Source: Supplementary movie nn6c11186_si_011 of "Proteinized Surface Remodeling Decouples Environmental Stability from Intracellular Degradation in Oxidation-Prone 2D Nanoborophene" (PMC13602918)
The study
Borophene is an atomically thin sheet of boron that oxidises easily. The authors coat it with human serum albumin (the product is called PBPH) and compare coated with bare borophene (BPH), in solution and in cultured A549 human lung cancer cells.

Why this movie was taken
It is one of a set of label-free time-lapses of live A549 cells given the material, most probably PBPH here. The file order points to an 8 h PBPH series viewed through the Z-axis, but the printed clock runs from 0 to 12 h, so the exact caption is unsure. Single panel, low-coherence holotomography, no dyes: grey level is refractive index (printed scale 1.321 to 1.372, brighter is higher). Untreated cells also contain high-index lipid droplets, so brightness alone does not identify the material. The printed counter gives 361 time points in 12 h, about 2 min apart; the focal plane may change during the movie. Scale bar 5 µm.

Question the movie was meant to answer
What happens over hours to the material and to the cell exposed to it, and where in or around the cell?

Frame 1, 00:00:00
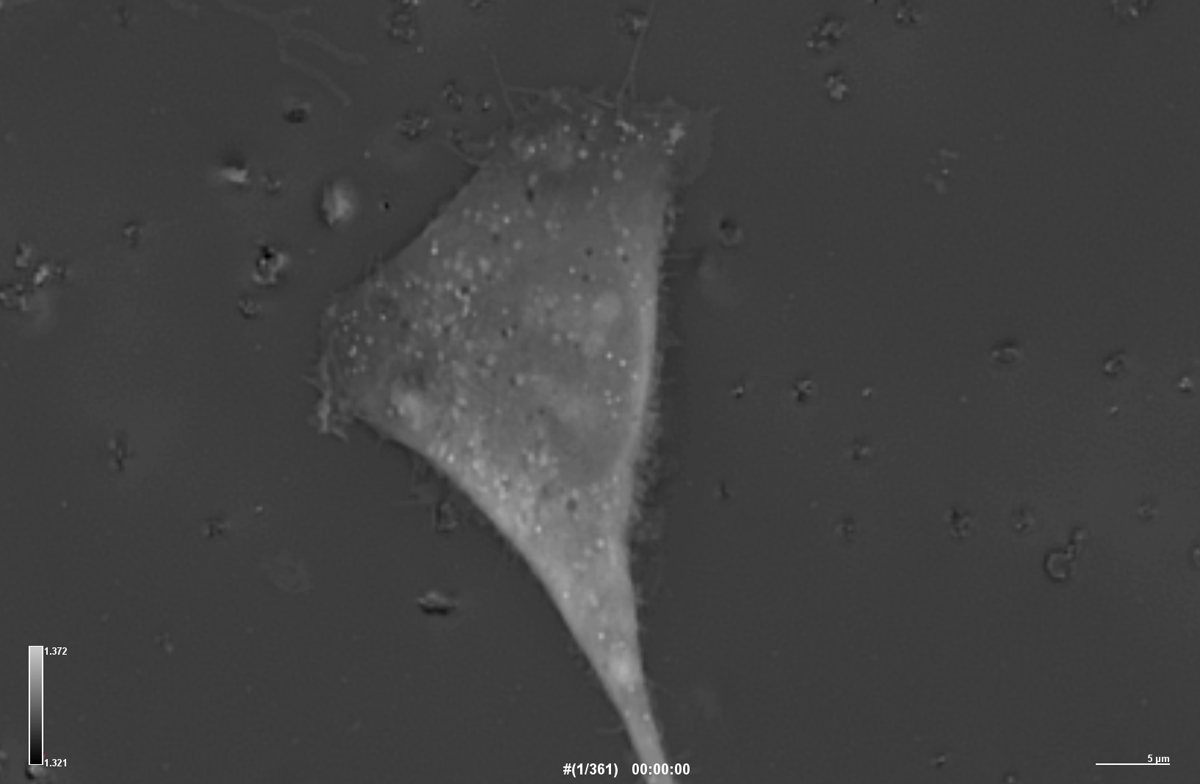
This is a single live A549 cell, an alveolar type II-like lung cancer cell, attached to the dish and sharing its surroundings with scattered particles. Such cells crawl by pushing out actin-rich protrusions and pulling in a trailing tail, and they sample their medium by endocytosis and macropinocytosis, sending the uptake to lysosomes. An albumin coat could alter how borophene sticks to the membrane, enters and degrades; the movie asks where the material goes and whether the cell tolerates it.

At time zero the cell looks intact, well spread and polarised: a broad end with thin filopodia or retraction fibres narrows to a thick, high-index tail, and fine hair-like projections line one flank. The smoother, lower-index central region is probably the nucleus, and the rounded denser patches in it nucleoli. Around it sit many dense puncta, which could be lipid droplets, lysosomes or lamellar bodies, and a few low-index spots that are probably fluid-filled vesicles. None can yet be called internalised material.

Irregular clusters lie on the surrounding substrate, some near the cell edge; they are probably PBPH aggregates, though cell debris is possible. I see no blebbing, rounding or swelling, so this is the baseline for later change.

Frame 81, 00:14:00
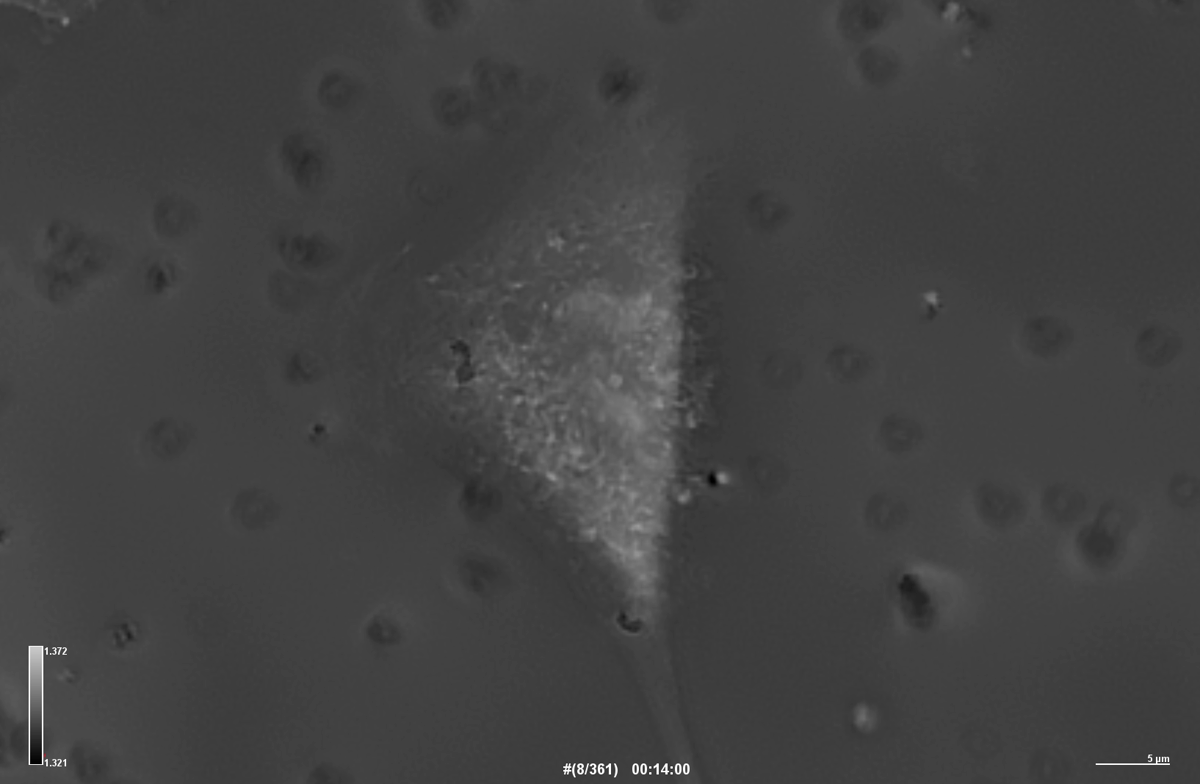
The cell is probably little changed. The view has climbed from near its base to its upper surface, so its smaller, fainter outline reflects its dome shape rather than retraction. On the way up, sharply bounded large dense bodies appeared within the smooth central region, supporting the earlier reading of nucleoli in a nucleus, with densely granular cytoplasm around it. At 14 min, short curved filaments cover the upper surface and fringe one flank. These are probably microvilli, actin-cored finger-like projections typical of alveolar type II-like cells, which enlarge the membrane available for particle contact.

Irregular dark clusters, probably PBPH, sit at the side of the cell body and over the start of the tail. Both are already recognisable by about 6 min and remain at 14 min, suggesting adhesion rather than free drift. Measured against particles on the dish, both move roughly 2–3 µm in these minutes, the tail cluster toward the cell body, so attached material can be carried or slide. Another particle lies against the microvilli on the opposite flank. Contact is the step before uptake, but none of these is demonstrably inside. I see no blebbing or swelling.

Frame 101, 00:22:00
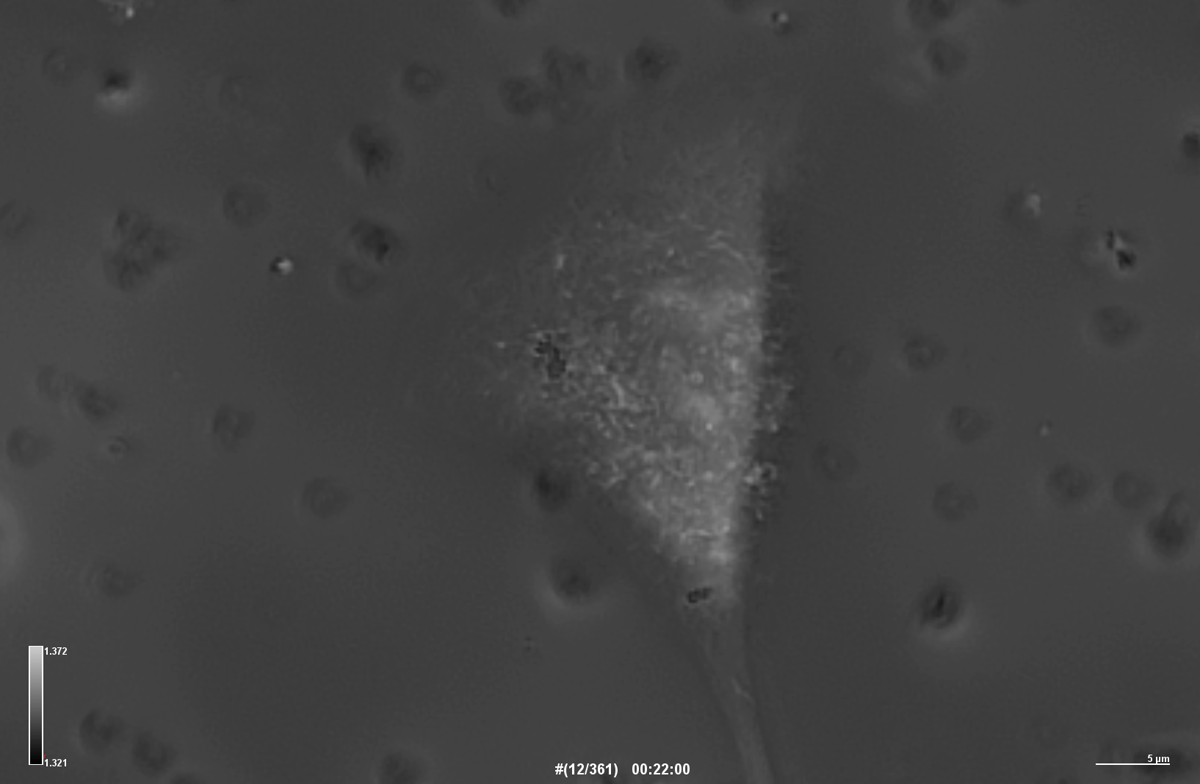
The cell is holding two particle clusters at its surface, while others only brush past. The cluster on the side of the body stays among the microvilli from 14 to 22 min and shifts about 1 µm toward the nuclear region relative to particles on the dish. Much of that shift is shared by the cell body, so the cluster is mostly being carried along. The cluster over the tail changes orientation and ends about 1 µm closer to the body, after first moving slightly outward. Membrane and cortical actin flow could drag it this way, as could a small tail retraction.

The particle against the opposite flank was gone by 16 min, so that contact was transient; only a small looped membrane structure remains there. The microvilli rearrange between time points, as expected of dynamic actin.

Both clusters remain sharp in the microvillar plane, which favours surface attachment over uptake. Their dark appearance does not establish composition, since strong scattering or absorption can distort measured index. I see no blebbing or swelling.

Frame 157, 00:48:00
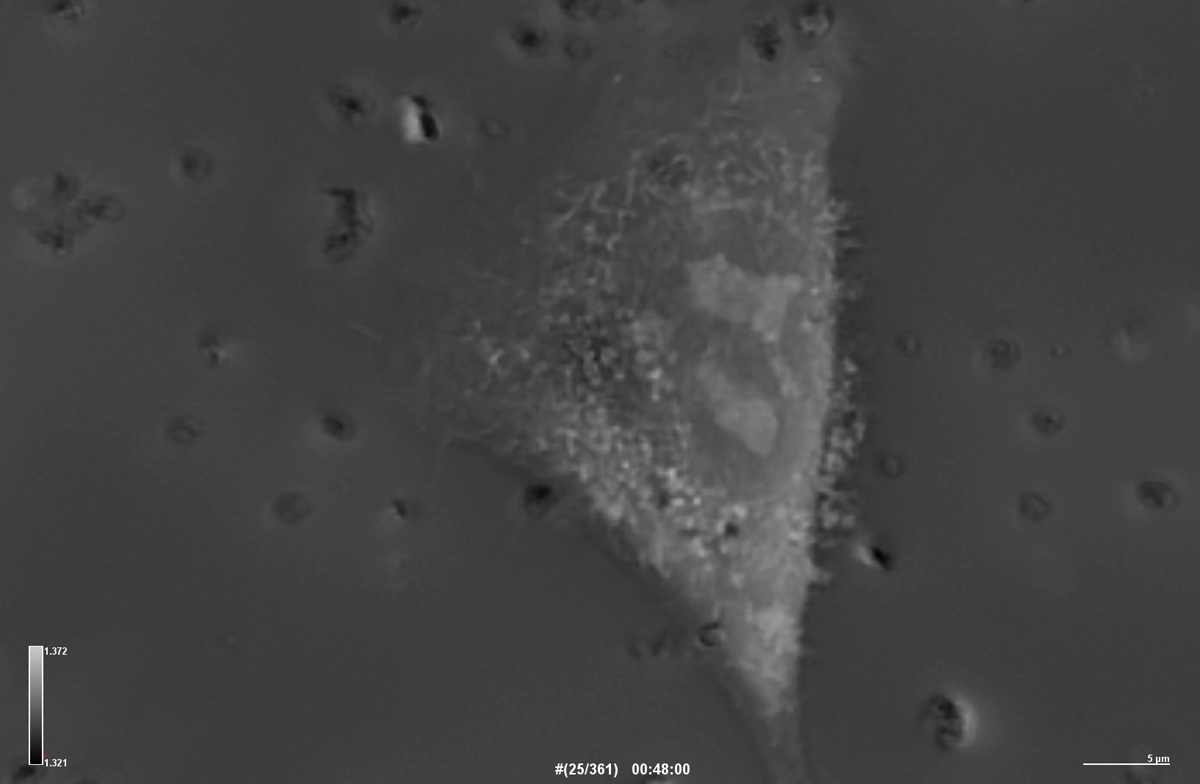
The cell keeps the cluster on the side of its body attached but has not clearly taken it in. Measured against the changing scale bar, the cluster stays about 14 µm from the opposite flank, so the membrane and cortex beneath it probably hold it in place. It is distinct among the microvilli until at least 44 min. By 48 min, with focus now deeper, a dark, speckled patch lies there among cytoplasmic granules. This could be the cluster's shadow from above, low-index vesicles, or early engulfment.

The cluster over the tail probably slid to its edge between 26 and 32 min. A ring-like body remains there at 48 min, although a second particle nearby makes its identity uncertain.

The deeper view supports the earlier nuclear reading: a smooth oval nucleus holds large, irregular nucleoli, the sites of ribosome assembly. The cell itself has moved: relative to a cluster fixed on the dish, the nucleoli lie about 4 µm from their starting place, toward the tail and the microvillar flank, and the side cluster travels with them. Dark spots in the cytoplasm near the tail may be vesicles or internalised particles. The cell's apparent enlargement is mostly magnification, and I see no blebbing or nuclear condensation, so it shows no obvious injury.

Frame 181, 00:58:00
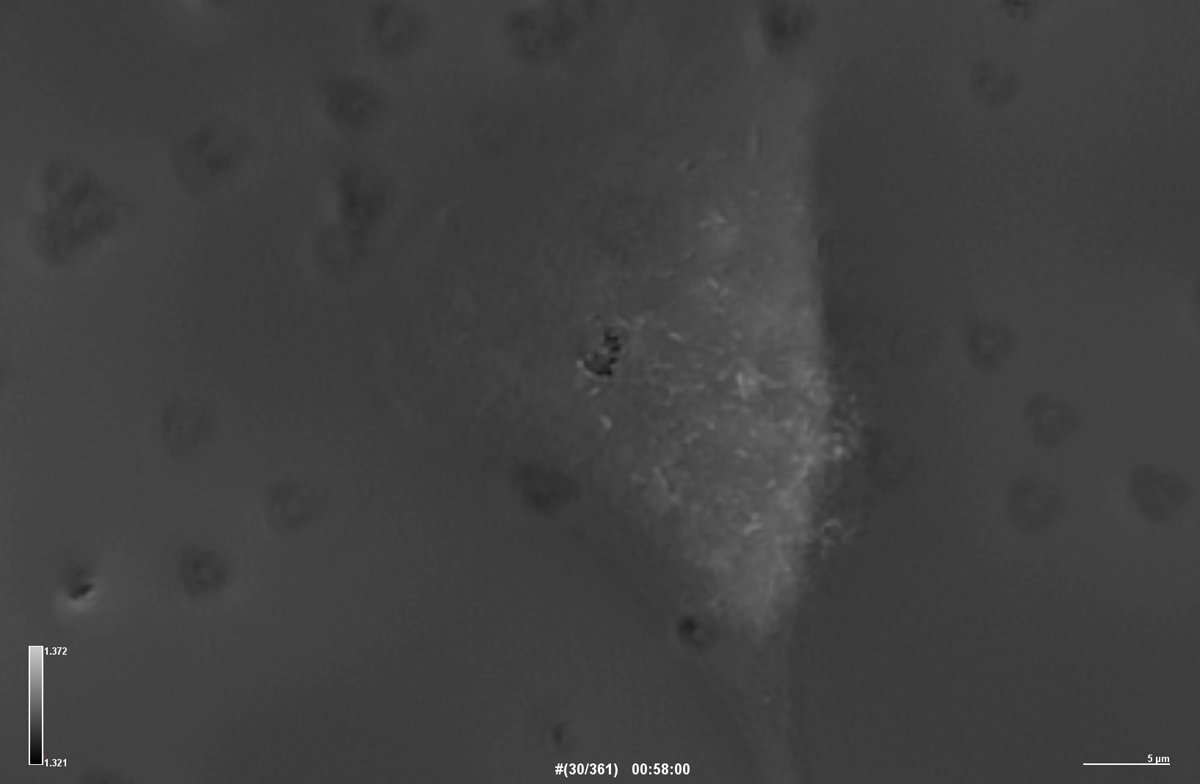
The cell still carries the side cluster on its upper surface, so this cluster has not been taken up whole in the first hour. As focus rises with the clock held at 58 min, the cluster sharpens at the level of the microvillar tips, directly over the dark, speckled patch seen in the cytoplasm from 48 to 54 min. That patch is therefore better explained mainly as the cluster's shadow than as engulfment, although small fragments or vesicles beneath it cannot be excluded. Bright strands touching the cluster may be microvilli gripping it, or its optical edge.

The ring-like body stays at the tail edge, and another particle stays beside the flank, while others pass by. Thin filopodia-like processes appear and vanish within minutes at the cell's corners, and small dark cytoplasmic spots near the tail change between time points, probably vesicles in motion. Until focus left them at 54 min, nucleus and nucleoli kept their shape. The later fading is the higher plane, not cell thinning or injury.

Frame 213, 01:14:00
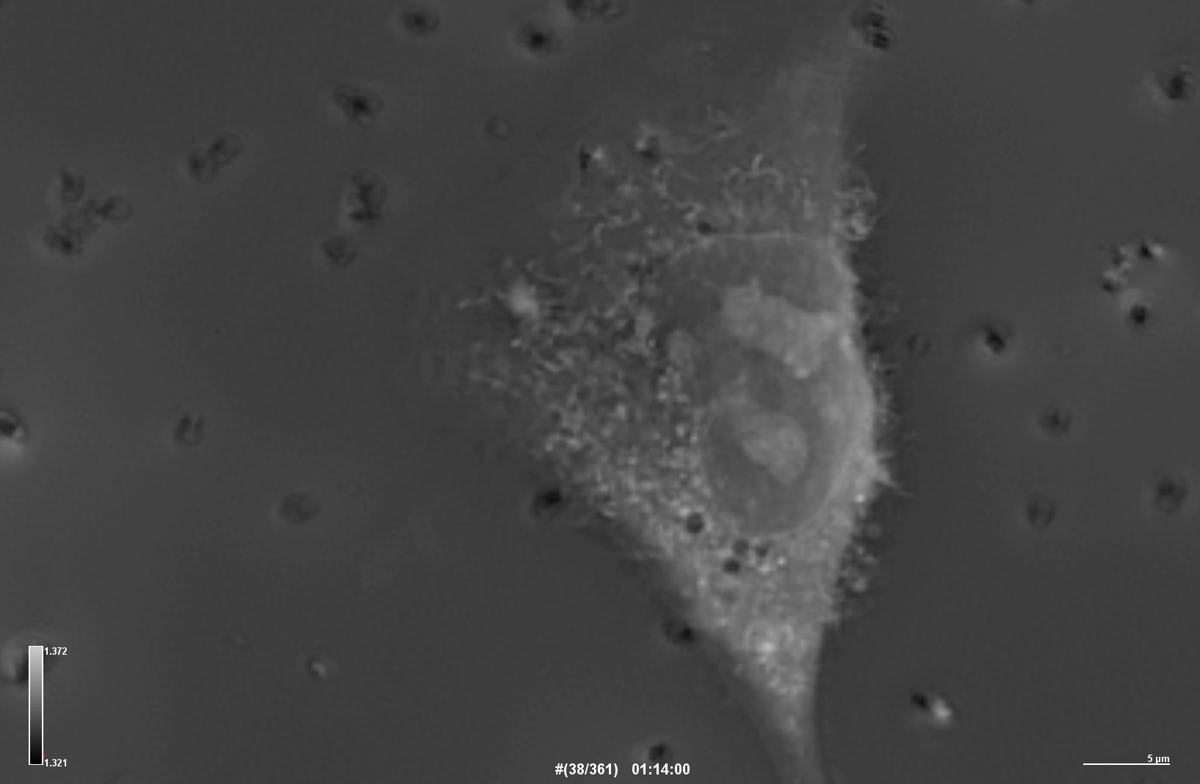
The cell is probably drawing the side cluster along its surface toward the nucleus. Between 58 and about 66 min the cluster moves roughly 1.5–2 µm inward while particles on the dish stay put, a pace that rearward flow of cortical actin could produce. Its grains also rearrange and look looser, perhaps as microvilli tug on them. As focus descends, it becomes a speckled patch by 70 min and no distinct cluster remains at nuclear mid-height by 74 min, so deep uptake is not shown; shallow engulfment remains possible.

A second, separate object lies deeper. While the cluster is sharp at the microvilli, a blurred dark disc sits about 5–7 µm from it toward the broad end, as a low-index body below the focal plane would look. It is probably a compartment inside the cell, because it shifts by 1–2 µm against the dish.

At nuclear mid-height, sharp, round, low-index bodies about 1 µm wide sit in granular cytoplasm at the tail-side pole of the nucleus. They are therefore probably inside the cell, as endocytic vacuoles or material-bearing compartments; index alone cannot tell which. One particle persists at the tail edge.

The nuclear envelope is crisp, the nucleus indented or lobed rather than the simple oval noted earlier, and the nucleoli intact. I see no blebbing or condensation.

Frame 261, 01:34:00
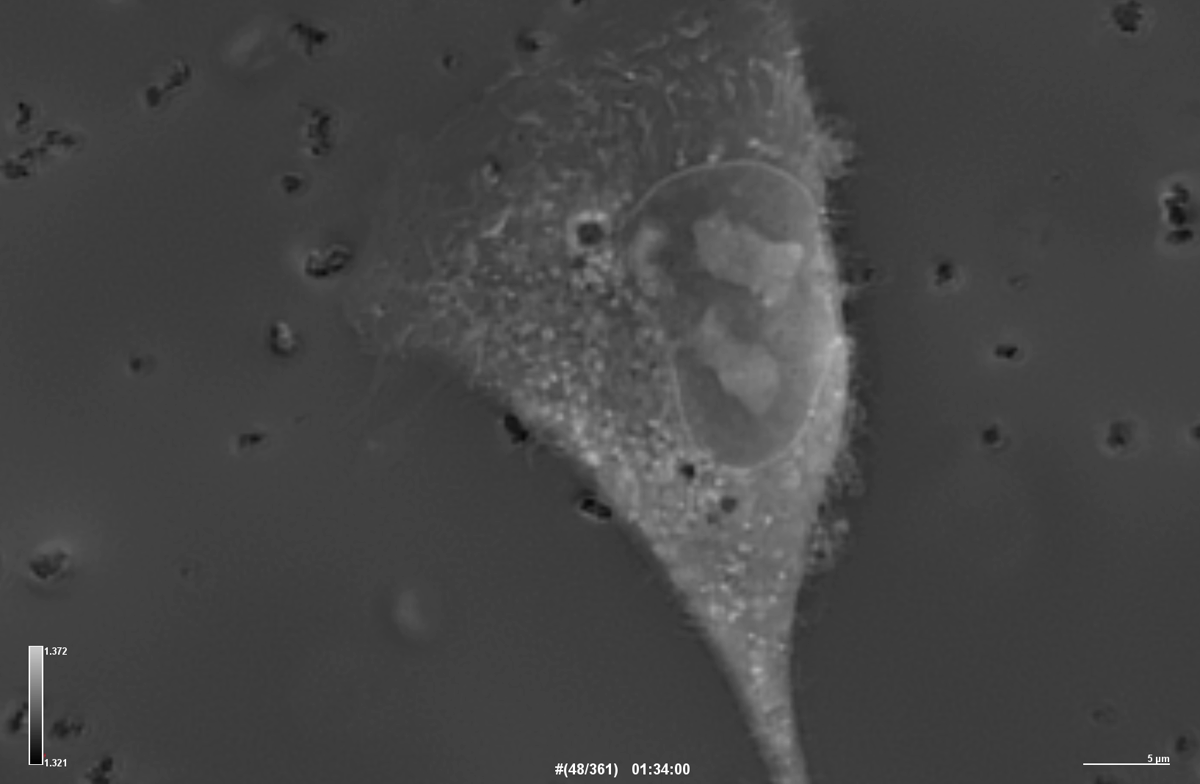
The cell holds a round, low-index compartment beside its nucleus that is distinct from the cluster on its surface. From 01:16 dark bodies lie in granular cytoplasm beside the nucleus, with the nuclear envelope and nucleoli in focus. By 01:34 one is a sharp, round body about 1.7 µm wide, ringed by dense granules and about 14 µm from the opposite flank. It lies where the deep disc noted before 01:10 would be found, several micrometres from the side cluster and below it, so it is unlikely to be that cluster swallowed whole. It could be a phagosome holding other material, a macropinosome or another fluid vacuole; the granules around it may be lysosomes or lipid droplets. No engulfment step is resolved. The similar bodies at the tail-side nuclear pole persist but rearrange, as moving endocytic compartments would.

A particle at the tail edge advances about 4 µm toward the cell body in uneven steps, mainly at 01:16–01:20 and 01:30–01:34, while another farther up that edge stays put relative to the nucleus. Cortical actin flow or filopodial pulling could drag it. The nucleus stays lobed but intact, and I see no blebbing.

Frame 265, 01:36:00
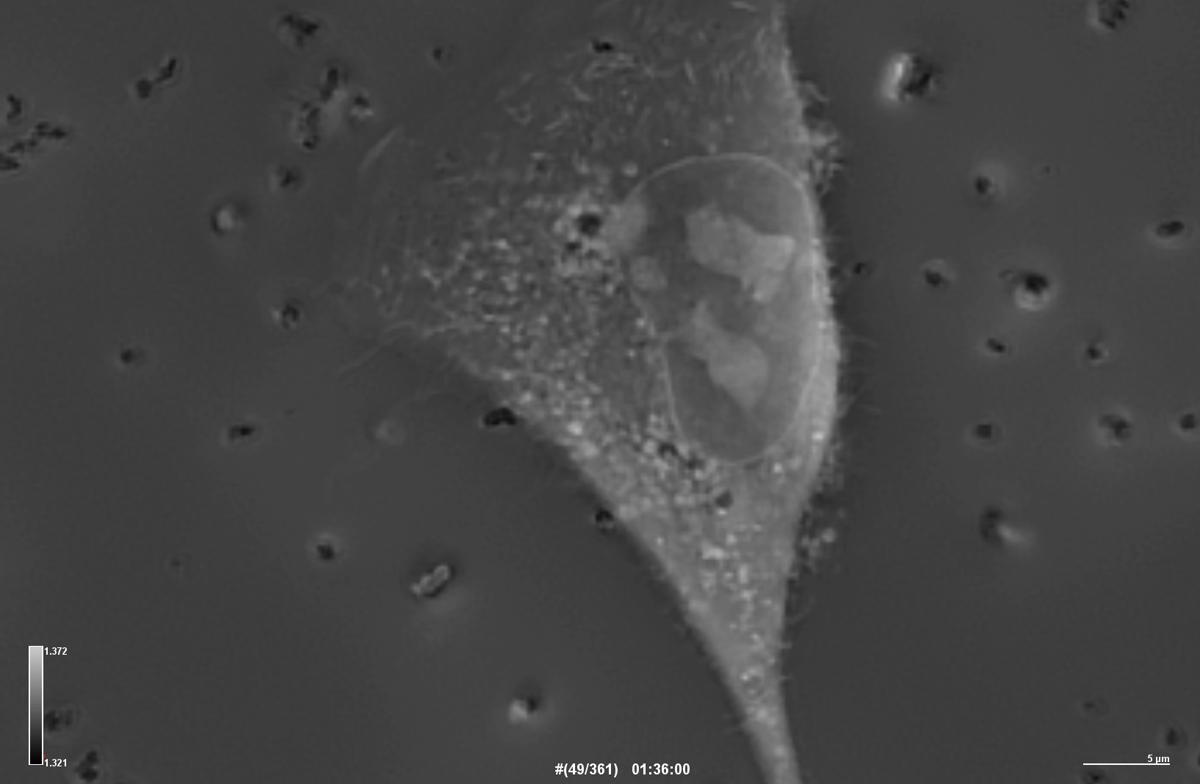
The cell is probably remodelling a vesicle cluster beside its nucleus, within an endocytic system that stays busy. Over these two minutes the large dark body moves about 0.6 µm toward the nucleus relative to the nuclear outline, looks smaller and less round, and has small dark spots next to it. Fission, rearranging vesicles or a slight focus change could explain this. The body still cannot be identified as PBPH. At the tail-side nuclear pole, small dark bodies now form a broken row along the envelope, probably compartments moving on microtubules.

Surface capture is not steady: the particle that had advanced along the tail edge now lies over 1 µm back toward the tail, if it is the same one, whereas its neighbour stays close to the body. Several particles newly in view in the medium keep contact possible.

The main nucleoli keep their shape. The dense crescent in the nuclear lobe now appears as two bodies, probably a different optical section. I see no blebbing.

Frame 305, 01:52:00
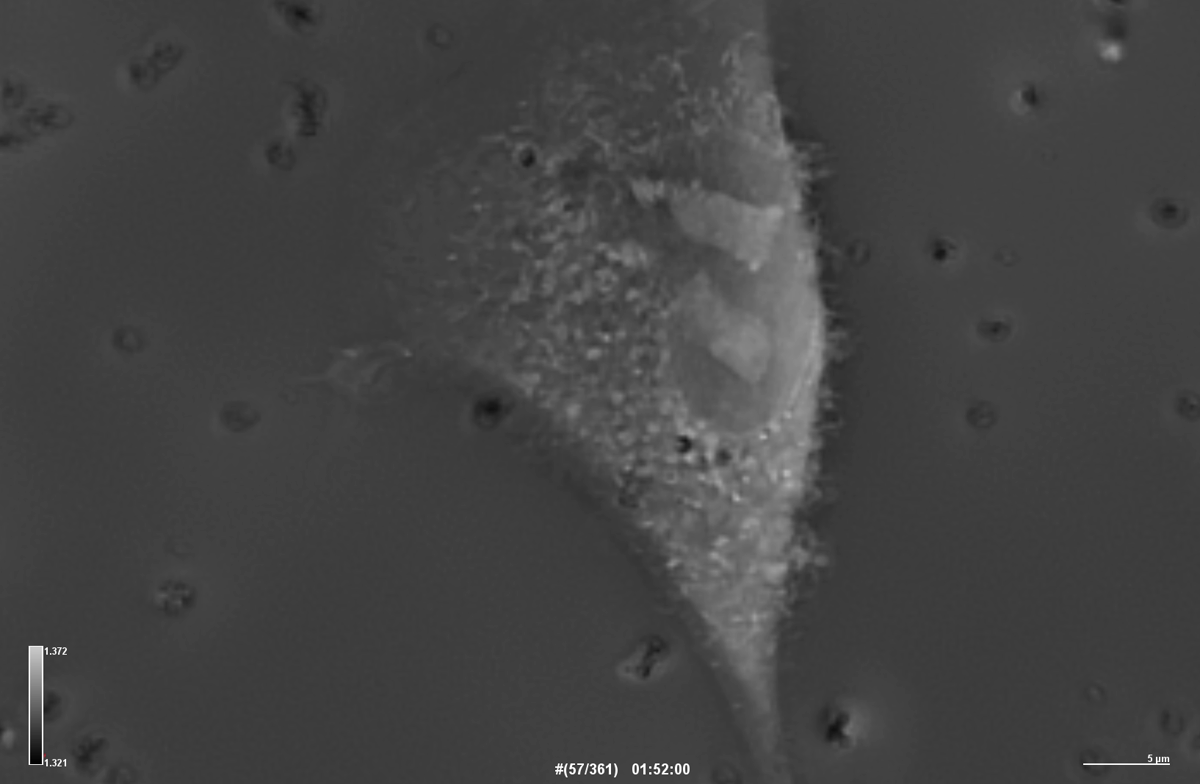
The cell pushes out a new protrusion while still carrying its dark perinuclear compartments. From 01:48 a dense ridge rises at its pointed flank, lengthens by 01:50 and becomes a frayed, sheet-like extension about 5 µm beyond the margin at 01:52. This is probably an actin-driven ruffle, which could capture particles or fluid, but no engulfment is visible; a particle near it around 01:48 is gone by 01:52.

The large dark body stays sharp and round beside the nuclear envelope until 01:48, so my earlier suggestion of fission is not supported. As focus rises it fades at 01:50 and leaves a blurred dark disc nearby at 01:52, so it has most likely dropped below the focal plane rather than disappeared. The smaller sharp spot about 3 µm away may be another compartment. Dark bodies persist at the tail-side nuclear pole.

One edge particle stays attached. The other is replaced by a textured patch just inside the margin, possibly after being pulled onto the cell. The nucleoli remain intact, and I see no blebbing.

